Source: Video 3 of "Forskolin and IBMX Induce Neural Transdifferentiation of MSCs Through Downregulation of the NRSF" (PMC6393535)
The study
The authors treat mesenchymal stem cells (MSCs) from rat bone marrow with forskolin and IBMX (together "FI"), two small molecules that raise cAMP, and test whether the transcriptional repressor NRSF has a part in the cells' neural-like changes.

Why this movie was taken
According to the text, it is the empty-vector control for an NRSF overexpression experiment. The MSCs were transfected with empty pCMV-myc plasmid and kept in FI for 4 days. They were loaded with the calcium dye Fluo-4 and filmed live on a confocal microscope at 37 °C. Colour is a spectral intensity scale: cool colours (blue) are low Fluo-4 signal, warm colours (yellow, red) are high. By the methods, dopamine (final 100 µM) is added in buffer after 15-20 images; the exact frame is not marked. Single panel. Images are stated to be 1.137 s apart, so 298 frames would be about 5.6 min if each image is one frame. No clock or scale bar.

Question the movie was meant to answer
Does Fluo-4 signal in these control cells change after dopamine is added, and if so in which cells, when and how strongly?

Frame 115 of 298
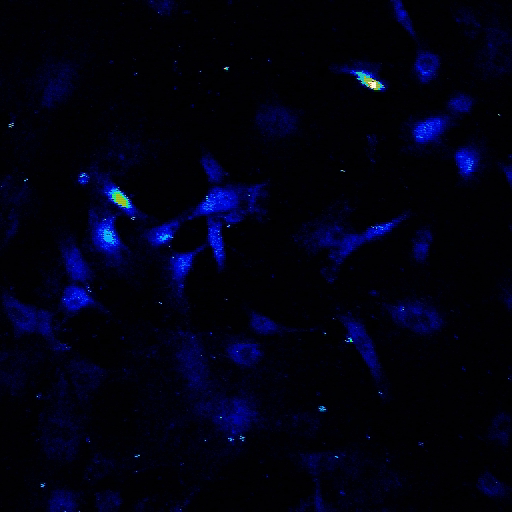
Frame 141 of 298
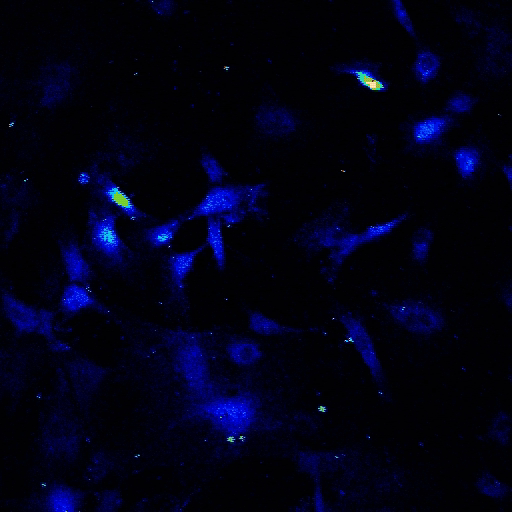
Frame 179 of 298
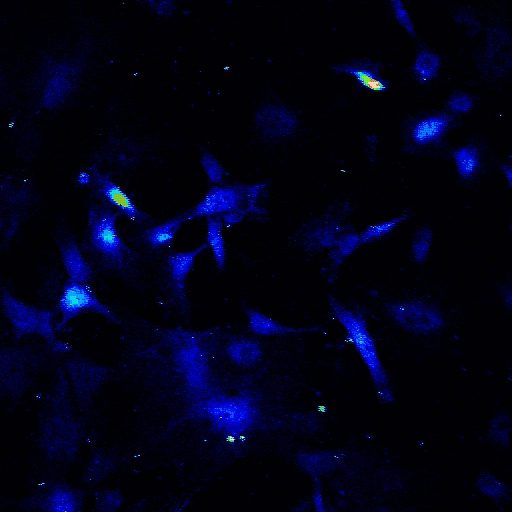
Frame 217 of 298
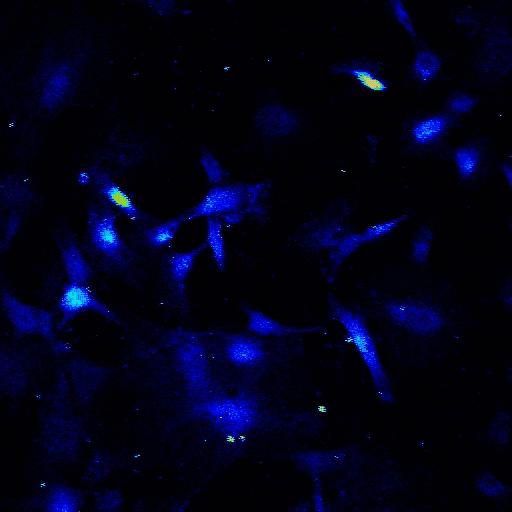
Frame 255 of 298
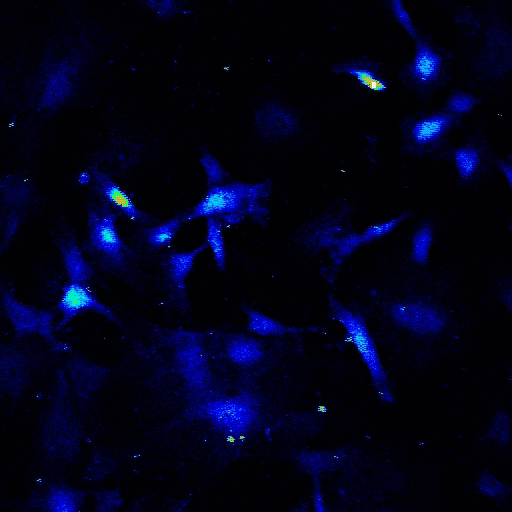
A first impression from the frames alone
Calcium rises advance slowly across the field, minutes after the stated dopamine addition. Frames: flat cells rise first (about 124), then the compact process-bearing cell (about 144), long spindle (about 170), hub (about 225), far rounded cell (about 240) and a last flat cell (about 280). Exceptions are a late rounded cell beside the pair and one early far flat cell. Knowledge: contact or ATP calcium waves usually cross neighbours in seconds to tens of seconds, so this is slow for one wave. Inference: a slowly mixing or accumulating trigger, read out through different cell thresholds, or relayed ATP release. The background does not predict an ordered recruitment.

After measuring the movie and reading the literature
Stem-cell calcium rises sweep across one field
In this one control movie 30 of 37 measured cells brighten in turn, loosely ordered from lower left to upper right, but the paper's plots imply about 0.25 s per frame, so the sweep takes roughly 40 seconds, an ordinary speed for a spreading drug or a calcium wave, and none of the three other movies tested shows it.

What fails first: the sweep appears in one movie and in none of the three others whose onsets I tested; the upper half of the field shows no order by itself (n=13, p 0.27); and no test of cause (tracer, vehicle, apyrase, moved pipette) exists in the files.

What is seen is nevertheless clear. In this control, 30 of 37 hand-placed cells rise, between frames 127 and 280, beginning along the bottom and left and ending at the top and right. Position predicts onset (R2 0.56, p 0.0001 against shuffled onsets), and an independent segmentation agrees (46 of 53 regions, R2 0.49, p 0.0001). The order comes from the contrast between lower-left and upper-right cells and from the lower half (p 0.005). Neighbours still share deviations from the plane (p 0.011), so the front is ragged. Drift, repeated frames and resting brightness do not explain it.

The first reader found this minutes late and too slow for a wave. That rests on the stated 1.137 s interval, and the paper's own plots contradict it: features of the traces in Figs 6B and 5B match Videos 4 and 2 at about 0.25 s per frame. Scan-line offsets in Videos 3 and 4 fit fast two-way scanning, though the other movies show none. If Video 3 shares that clock and zoom, recruitment takes about 40 s at about 20 micrometres per second, like known calcium waves. The addition is unmarked; 15-20 images at 1.137 s would fall near frames 70-95, so much of the silence may precede dopamine.

The cause is inferred. The simplest is dopamine pipetted into a still chamber and arriving from one side. A relayed ATP wave is a serious rival, because a radial fit does as well and neighbours cluster. Regional differences between cells are possible. In Videos 2 and 4, 23 of 26 and 43 of 45 regions rise within 25-37 frames without direction.

The passages and figures I read do not report or plot the order; Video 3 supplies only a responder percentage. Staggered arrival matters for it: by frame 245, about 60 s on the fast clock from the first frame, 22 of 37 cells had passed 10%, against 30 by the end. The paper's threshold is 20%, so these are not its numbers. Fig 6B also stops just before nearly every region of the NRSF-overexpressing movie rises, perhaps after a second addition. I rate the sweep real in this dish, unreported and probably ordinary.

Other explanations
1. Relayed ATP or gap-junction wave from near the flat pair, about 30%. For: neighbour-correlated residuals (p 0.011), radial fit equal to plane, about 20 um/s lies within the 9-23 um/s of astrocyte waves. Against: early cells lie along two sides rather than round one source, and the ordered field is larger than the roughly 200 um radius in that paper. Untested without blockers.
2. Regional culture differences (flat or differently loaded cells earlier), about 12%. For: earliest cells mostly flat; two-block pattern with an unordered upper half. Against: early compact cell (144), late flat cell (276), no relation to resting brightness.
3. Independent latencies in chance order, about 6%. For: direction noticed post hoc; 0 of 3 other movies show one. Against: p 0.0001 in both measurements.
4. Focus, drift, scan or display artefact, about 2%. Against: no drift or splice, onsets staggered over 150 frames.

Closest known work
Nearest opened: PMC5640625 (passages), astrocyte calcium waves: 22.6 um/s near by gap junctions, 9.3 um/s far by diffusing ATP, radius about 200 um. Same: ordered recruitment at similar speed, with diffusion as a slow carrier. Differs: astrocytes, mechanical point stimulus.
PMC5011778 (passages opened): single-cell calcium responses of adipose MSCs to noradrenaline; cells seeded sparsely to prevent communication during imaging. Same: catecholamine responses in MSCs. Differs: no spatial order in the passages read.
PMC5597679 (not opened): ATP calcium signalling in MSCs. PMC11011116 (not opened, abstract only): all-or-nothing agonist responses.
PMC6393535: source, opened.
Left as new: only one instance of a directional sweep in FI-treated MSCs after stated dopamine addition; I found no paper reporting it in eight searches.

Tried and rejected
Distance-squared front: no better than linear. Resting brightness as cause of order: no relation. Drift or splicing: none. A jolt marking the addition: none in Video 3; Video 1 shifts about 1 px at frames 22-29, which may be handling, and if that is its addition then it came early there. A common direction across movies: none. The 1.137 s interval as clock: contradicted by Figs 5 and 6. Not run: onset order in Video 5, and a formal choice between plane and single source on the disc data.

